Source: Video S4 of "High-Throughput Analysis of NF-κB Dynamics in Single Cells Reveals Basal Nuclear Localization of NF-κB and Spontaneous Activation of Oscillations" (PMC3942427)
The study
The authors develop an automated time-lapse method to measure how much of the transcription factor NF-κB is in the nucleus of single living cells. They use mouse embryonic fibroblasts from a GFP-p65 knock-in mouse, which make the tagged p65 subunit of NF-κB at physiological, very dim levels. In the main experiments nuclei are stained with the live DNA dye Hoechst 33342 and cells receive TNF-α at various doses.

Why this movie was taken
It belongs to a set of four movies checking whether the dye and its imaging harm the cells. This one shows the GFP channel of cells not stained with Hoechst. Green is GFP-p65, so it reports where p65 is and how much there is; there is no separate nuclear marker. Single panel, confocal, 20× objective, open pinhole (slice about 10.7 µm, about the whole cell thickness). 150 frames, 6 min apart by the Methods, 15 h in total. No scale bar or clock is visible in the frames supplied. The caption does not say whether TNF-α was added.

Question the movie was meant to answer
How do cells without the dye fare over 15 h of imaging, for comparison with stained cells?

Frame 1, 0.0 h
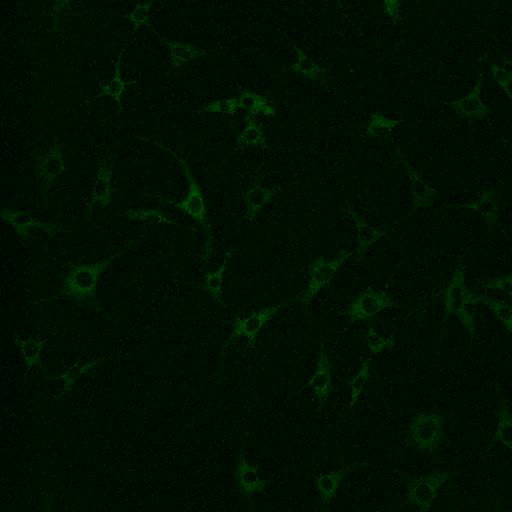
These mouse embryonic fibroblasts carry GFP on their own p65 gene, so the signal shows where the natural, scarce pool of this NF-κB subunit sits. In other work on resting cells, p65, mostly paired with p50, is bound by IκB proteins, which mask its nuclear import signal and aid its export, so the complex shuttles but stays mainly cytoplasmic. TNF-α activates IKK, IκBα is degraded, and p65 enters the nucleus within tens of minutes; it then switches on IκBα itself, which pulls it back out and can produce repeated pulses.

The fibroblasts here are in the resting state: in nearly every cell where the nucleus can be made out, it is a dark oval inside a brighter cytoplasm, so most p65 is held outside. Because the optical slice spans about the whole cell, some faint nuclear signal probably comes from cytoplasm above and below. Cells differ in brightness, through p65 level, thickness or both. They are sparse, attached and spread, some with long thin processes, as healthy migratory fibroblasts should be.

Without Hoechst, the movie tests whether cells keep moving, dividing and surviving when no dye sits on their DNA. The companion movie of this same field was recorded in the Hoechst channel, so these cells probably received that excitation light as well as the GFP excitation. Any later nuclear entry would suggest stimulation or spontaneous activation, but whether TNF-α was given is not stated.

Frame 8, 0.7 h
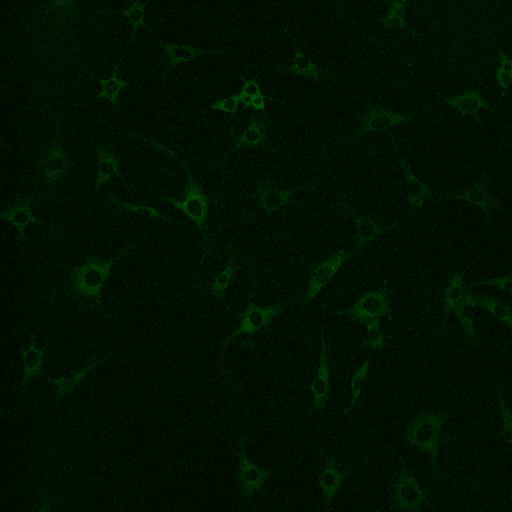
The fibroblasts keep p65 in the cytoplasm while they crawl and reshape. Nuclei that can be made out are still darker than their surroundings, with no shared wave of nuclear entry over about 40 minutes. In other work, a strong TNF-α dose drives p65 into most nuclei within roughly half an hour, so these cells were probably not strongly stimulated at the start; a weak dose or later addition remains possible.

Actin-driven protrusion and adhesion turnover probably underlie the shape changes. The compact, bright cell at the upper right spreads into a broad, dimmer one, probably because thinning spreads the same p65 over more area. The long-tailed cell broadens around its nucleus as its processes become fainter, suggesting that they thin or partly withdraw. In the upper cluster, neighbours draw together and a third nucleus becomes distinct; with no clear mitotic rounding, overlapping cells separating is likelier than division. No cell clearly dies.

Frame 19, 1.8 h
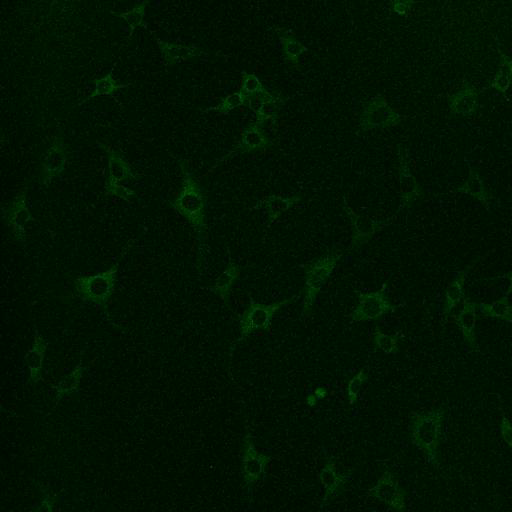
A fibroblast below the centre divides, direct evidence that unstained cells can cycle under this imaging. It draws in its long process and shortens by about 1.2 h, is a round ball by 1.4 h, and has become two small round daughters by 1.8 h. In other work, mitotic rounding comes from weakened adhesions, a contracting actin cortex and rising internal pressure, and an actomyosin ring then pinches the cell in two. The ball shows no dark nucleus, as expected once the nuclear envelope breaks down and p65 mixes through the cell; this is not NF-κB activation. Its brightness probably reflects thickness rather than new p65.

Elsewhere, most visible nuclei stay dark, so p65 remains mainly cytoplasmic, making strong stimulation at the start still less likely. Cells keep migrating: the upper cluster spreads and meets the cell below it, while a slender cell leaves the long-tailed one, shortens and comes to lie against its other neighbour. No clear death is seen.

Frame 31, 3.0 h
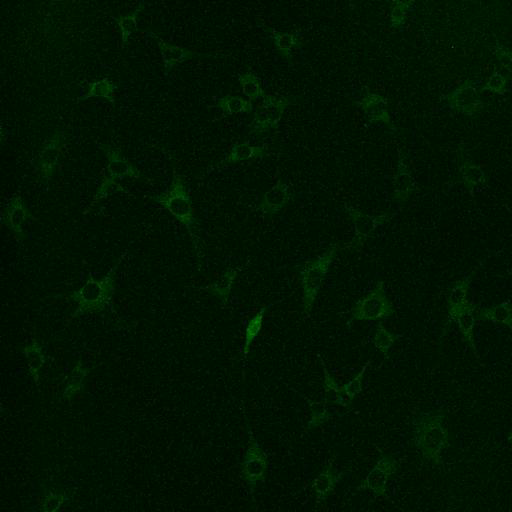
The new daughters leave mitosis quickly: still round at 2.0 h, they have flattened and sent out processes by 2.2 h, and by 3.0 h one lies against its slender neighbour with the other just below. They dim as they spread, supporting thickness as the cause of the mitotic brightness. Respreading probably reflects renewed integrin adhesion and actin protrusion, so this division yields two attached, living cells.

The large fibroblast above them narrows gradually, then between 2.8 and 3.0 h collapses into a compact, bright spindle with no dark nucleus. It is probably rounding up for mitosis, as the first cell shortened before dividing. Early apoptotic shrinkage or isolated p65 entry is possible; whether it rounds and splits will tell.

Most other visible nuclei remain dark, so p65 is still mainly cytoplasmic across the population. The cell that met the upper cluster pulls away again, so that contact was transient.

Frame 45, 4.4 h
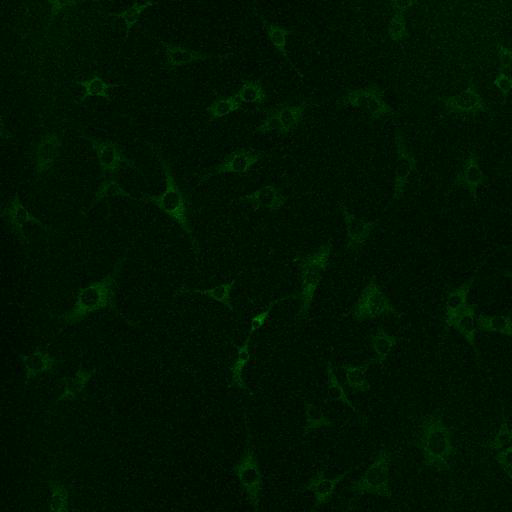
The shortened fibroblast was entering mitosis, which settles the earlier doubt in favour of division over apoptosis or isolated p65 entry. It is round by 3.2 h, still trailing a remnant of its lower process, and has pinched into two lobes by 3.5 h. By 3.7 h both daughters show a dark nucleus, so they have probably rebuilt their nuclear envelopes and restored p65's cytoplasmic bias through IκB masking and export. The p65 seen throughout the mitotic cell was therefore mixing, not signalling.

The daughters crawl apart along the mother's long axis, the lower one spreading along the old process. A thin strand joins them at 4.2 h, perhaps a late cytokinetic bridge or touching processes, while the upper daughter extends a process toward the large neighbour.

Most other nuclei stay dark. The triangular cell to the right loses its clear nuclear outline by 4.4 h; modest p65 entry or a change in thickness could explain that. Contacts in the lower cluster loosen as cells migrate, and none clearly dies.

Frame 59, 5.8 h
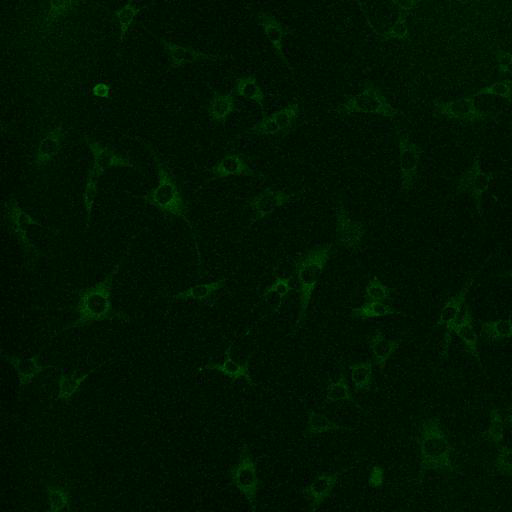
Two more fibroblasts enter mitosis close together, so unstained cells are still cycling well into the recording. The triangular cell on the right shows a dark nucleus again by 4.9 h, is a ball at 5.1 h, and by 5.6 h has given two daughters, which show dark nuclei by 5.8 h. Its blurred nucleus at 4.4 h therefore reflected no lasting p65 entry; thickness or a brief shift remains possible. The broad cell near the bottom is also round by 5.1 h and is lengthening at 5.8 h, probably in anaphase or early cytokinesis, though two daughters are not yet distinct.

The small star-shaped cell at upper left pulls in its processes and is a compact, bright ball at 5.8 h. Mitosis is likely, but apoptotic rounding cannot be excluded until it divides or fragments.

The earlier daughters lose their clear connecting strand and move apart; the upper one settles beside the large neighbour, both keeping dark nuclei. Across the other cells p65 stays mainly cytoplasmic, with no shared nuclear entry.

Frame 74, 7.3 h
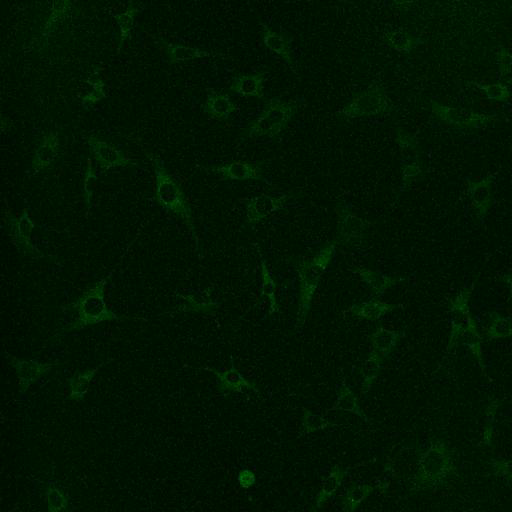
The compact star-shaped fibroblast at upper left was in mitosis, so apoptotic rounding can be set aside: it stays a smooth ball through 6.6 h, pinches into two lobes by 6.8 h, and its daughters are sending out processes by 7.0 h. The broad cell near the bottom also completes division, with paired round daughters at 6.0 h that flatten and become dim by 6.6 h. A third fibroblast, beside the lower edge, keeps a dark nucleus until 6.8 h, contracts into a bright spindle at 7.0 h and is round at 7.3 h; mitotic entry is likely, pending division.

Elsewhere, motility continues without a dye-related burden: the small cell beside the large fibroblast draws out into a slender bipolar form, and the stacked pair to its right separates, dimming as they spread. A few broad cells lose a crisp nuclear outline, perhaps through thinning or slight p65 entry, but most nuclei stay dark. There is still no shared NF-κB response and no clear death.

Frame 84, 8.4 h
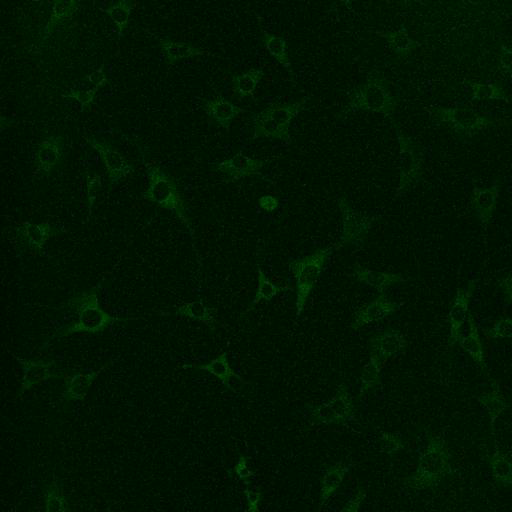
The fibroblast that rounded near the lower edge was in mitosis: it elongates by 7.6 h and has formed two lobes by 7.7 h. The daughters move apart along that axis and send out short processes by 8.4 h, so this unstained cell also completes division and both daughters reattach.

The broad, dim fibroblast in the centre still has a dark nucleus and a flat outline at 8.2 h, yet is a compact, brighter ball at 8.4 h. Cortical contraction and adhesion loss at mitotic entry probably drive this collapse; apoptosis remains possible until it divides or fragments.

Migrating cells also change shape: the slender bipolar cell below becomes triangular, probably as a new protrusion forms at its side. The broad upper-right cell with a blurred nucleus again shows a dark one, which argues against lasting p65 entry there. Across the population p65 remains mainly cytoplasmic, with no shared NF-κB response and no clear death.

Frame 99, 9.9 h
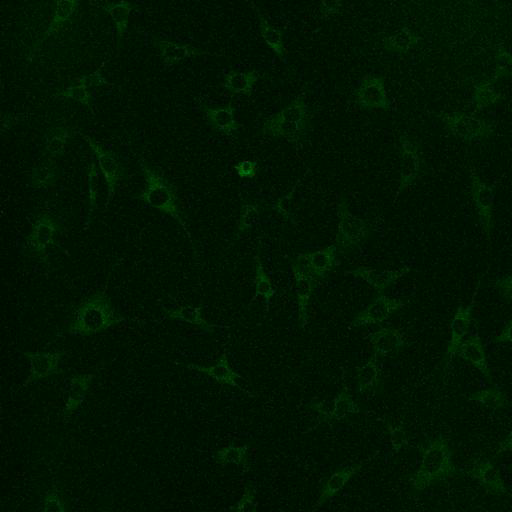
Three fibroblasts divide in this interval, so unstained cells are still cycling about 10 h into imaging. The central ball was mitotic, not apoptotic: it stays smooth to 8.9 h, splits by 9.1 h, and its daughters are dim, flattened and sending out thin processes by 9.9 h. The large fibroblast below and to its right moves faster, from spread with a dark nucleus at 8.4 h to compact spindle at 8.7 h, two lobes at 8.9 h, and daughters with dark nuclei by 9.1 h. This again fits rapid envelope rebuilding and p65 exclusion. At far left, another cell is round at 8.9 to 9.1 h and is replaced by two faint, spread cells.

The fibroblast above the central daughters contracts sharply between 9.7 and 9.9 h. Its nucleus is still dark, so the envelope is probably intact; early mitotic rounding is likely, but apoptosis is not excluded.

The lower-edge daughters have respread. Most visible nuclei stay dark, with no shared p65 entry or clear death.

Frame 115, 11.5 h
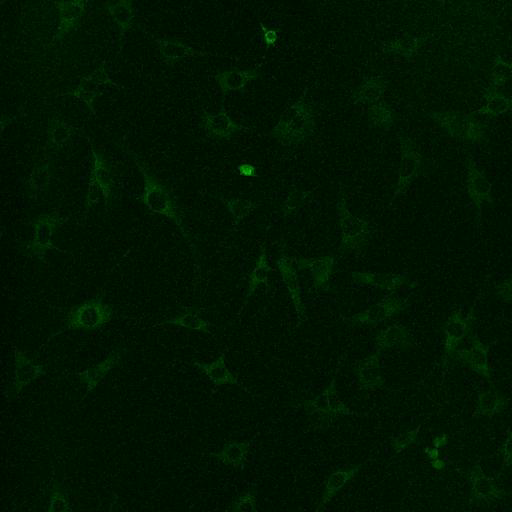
The contracted central fibroblast is probably dying, so I no longer favour mitosis there: for about 1.6 h it stays small, angular and bright, loses its dark nucleus by about 10.7 h and never splits, whereas the dividing cells so far split about 0.3 to 0.9 h after rounding. Its peak rises several-fold while its total signal rises only modestly, so shrinkage has mainly concentrated the p65. Arrested mitosis remains possible. The slender fibroblast near the top contracts similarly from 11.0 h, but keeps a dark centre and short processes, so its fate is open.

The upper-right fibroblast divides normally, round by 10.2 h and two daughters by 10.7 h, which spread and dim. The large lower-right cell rounds by 10.7 h, then forms three lobes by 11.5 h. Tripolar division or apoptotic fragmentation could explain this; whether the pieces respread will tell.

A spread fibroblast at lower left may be admitting p65 to its nucleus: the nuclear area rises from about a quarter of the surrounding signal at 10.3 h to 0.6–0.8 of it at 10.7–11.1 h, though a change in thickness is possible. Several cells right of centre also lose distinct nuclear outlines. Many other nuclei stay dark, so no population-wide NF-κB response is evident.

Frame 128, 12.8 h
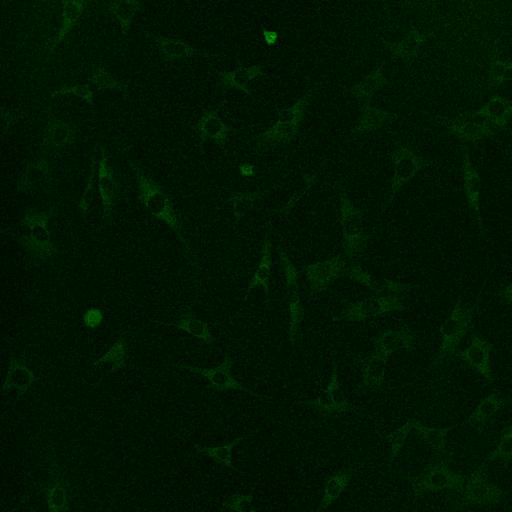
The small central fibroblast is dead or dying: after hours shrunken and undivided, it loses more than half its signal within about 12 min around 12.1 h, without respreading. Its membrane has probably ruptured and leaked soluble GFP-p65. The contracted fibroblast near the top loses its dark centre by about 11.8 h and stays compact, so it is probably dying too. Some unstained cells therefore die as well, although the cause is unknown.

The lower-right cell is dividing, not fragmenting, but abnormally: the smallest, middle lobe merges back into the lower one by 11.7 h, leaving two daughters with dark nuclei by 11.8 h. One furrow probably regressed, after a tripolar division or a large bleb in a bipolar one. At upper right, another fibroblast rounds by 11.8 h and splits by 12.3 h beside a neighbour. The bright left-hand cell excludes p65 until 12.1 h, then becomes a uniform ball by 12.6 h, probably entering mitosis.

Just below it, the lower-left fibroblast probably has p65 in its nucleus from 11.7 to about 12.5 h, the nuclear area reaching 0.7–0.8 of the surrounding signal. Its neighbour keeps a dark nucleus until 12.1 h, so this is not a shared focus shift; thickening may contribute. It fits a single-cell pulse, since several blurred nuclei right of centre are dark again.

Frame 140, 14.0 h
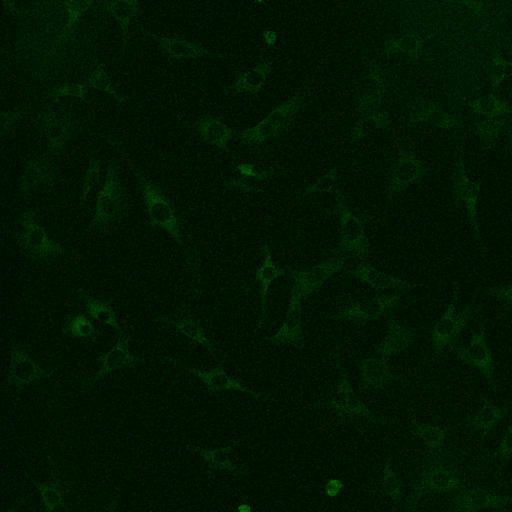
The bright left-hand fibroblast completes mitosis. It is round through 13.0 h, looks smaller at 13.2 h and becomes irregular by 13.4 h, and by 13.6 h it has given two daughters. Both have dark nuclei and are beginning to spread by 14.0 h, so p65 is again excluded from the nucleus. Unstained cells can therefore still divide about 13.5 h into imaging.

The lower-left fibroblast beside them clears p65 from its nucleus: the nucleus is visible again by about 13.2 h and falls to roughly 0.1–0.2 of the surrounding signal at 13.5–14.0 h. Re-export by resynthesised IκBα would explain this, though nothing here reports IκBα.

The contracted cell near the top loses over half its signal between two frames, at 13.3 to 13.4 h, while staying small, repeating the central cell's course. This strengthens the case for death: its membrane probably failed and released soluble GFP-p65, leaving a faint remnant. The central remnant persists as a living neighbour comes to lie against it.

Near the bottom, a spindle-shaped fibroblast becomes a bright ball between 13.8 and 14.0 h, probably entering mitosis. Another, cut off by the lower edge and probably a daughter of the division at 7.7 h, has stayed compact since about 13.2 h, so its fate is open. Most nuclei remain dark, with no shared NF-κB response.

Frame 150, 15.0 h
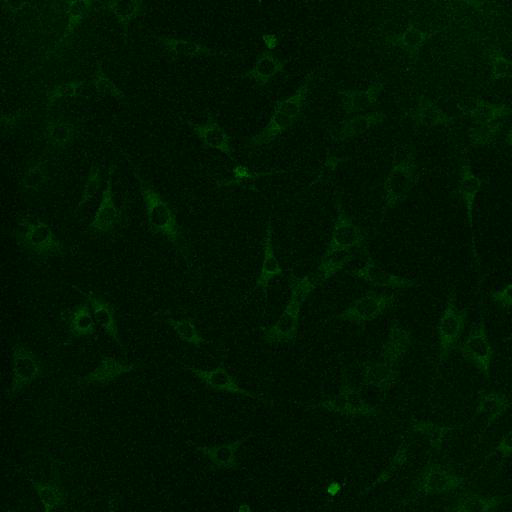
The ball-shaped fibroblast near the bottom is probably dying, so I no longer favour mitotic entry. Over the hour it never splits; it dims around 14.5 h, then becomes a smaller, angular, bright body, much as the earlier dying cells shrank and concentrated their p65. Delayed mitosis is still possible. The compact cell at the lower edge loses about two thirds of its peak signal between two frames, at 14.8 to 14.9 h, while staying in place. That is the abrupt fall seen in the central and top cells, so it has probably died by membrane failure too, although part of it lies outside the field.

The left-hand daughters keep dark nuclei as they flatten and dim, so they have re-established attachment and p65 exclusion. The fibroblast just below them loses its dark nucleus again: the nuclear area climbs from about 0.15 of the surrounding signal at 14.4 h to about 0.7 at 14.9 h, while the daughters' nuclei stay dark. A renewed single-cell p65 entry is the likeliest reading; thickness is an alternative. The small star-shaped cell in the centre stretches upward, while the living cell beside the central remnant extends thin processes.

Over 15 h, unstained cells completed about a dozen divisions, with a few probable deaths and no shared NF-κB response. Whether the dye adds harm requires the stained movies.

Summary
These fibroblasts hold a scarce pool of p65 in the cytoplasm. In other work, resting cells do this through IκB masking and nuclear export. Most discernible nuclei stay dark from 0 to 15 h, and no shared wave of entry appears, so there is no sign of strong, synchronous NF-κB activation. Single cells do depart from this: one lower-left fibroblast probably fills its nucleus around 11.7–12.5 h, clears it by 13.5 h and fills it again by 14.9 h. Weaker pulses could be missed without a nuclear marker.

The cells keep crawling, making and breaking contacts, and cycling. Thirteen divisions can be followed from 1.2 to 13.6 h, with another probable one at the right edge. Each mother rounds and brightens as it thickens, and p65 mixes through the cell once the nuclear envelope has presumably broken down; most split 0.3–0.9 h after rounding. Daughters then respread, and where nuclei can be seen they exclude p65 again.

From about 9.7 h a few cells take another course. They shrink, stay undivided and brighten as p65 is concentrated. Three then dim abruptly (about 12.1, 13.3 and 14.9 h), probably through membrane failure. A fourth was shrunken at 15.0 h.

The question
Unstained cells fare mostly well: over 15 h they stay attached, migrate and divide, with three probable deaths, one of them partly outside the lower edge, and a fourth likely under way. Good evidence is the division at 3.0–3.7 h, the ball at 7.3 h that divides by 7.7 h, and the paired daughters at left at 15.0 h. The compact cells at 11.5 h and the remnants at 15.0 h show that survival is not complete.

The movie answers clearly for the general behaviour of this field, but only partly as a control. The same field was also recorded in the Hoechst channel, so it controls for the dye and dye-light combination, not for the light itself. The stained companion field also keeps spread cells with dark nuclei to 15 h, with some compact bodies, but its divisions and deaths were not counted by hand. Death has no marker, cells cross the field edges, and cells left unimaged are needed to separate light from culture effects.

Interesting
1. Deaths begin only after about 9.7 h. In later work on GFP-p65 knock-in fibroblasts under flowing medium, unstimulated cells divided and showed no apoptosis until 10–12 h [PMC4798970], so the late onset fits culture or accumulated stress without TNF-α; with so few cases my confidence is low. Varying exposure and adding a caspase reporter and a membrane-impermeant dye would test it. The top cell still excluded p65 from its nucleus while contracted at 11.5 h, so shrinkage may not need prior p65 entry; that is tentative.

2. One lower-right cell formed three lobes at 11.5 h, but the smallest merged back and two daughters with dark nuclei remained by 11.8 h. A tripolar mitosis with one regressed furrow, or a large bleb in a bipolar division, could explain this; the first would probably leave one daughter with extra chromosomes. Centrosome and chromatin reporters would decide.

3. Daughters often show dark nuclei within about 6–18 min of visible splitting (for example 3.5–3.8 and 8.8–9.0 h), so p65 localisation is reset quickly. I am fairly confident of the timing, less so of the mechanism. A nuclear-envelope marker and export inhibition would separate exclusion at reassembly from later export.

4. The lower-left cell's repeated nuclear filling, out of step with its neighbours, resembles the spontaneous activation in an unstimulated cell shown in another movie of this study. Confidence is moderate, since thickness can also hide a nucleus. A nuclear marker and an IKK inhibitor would test it.

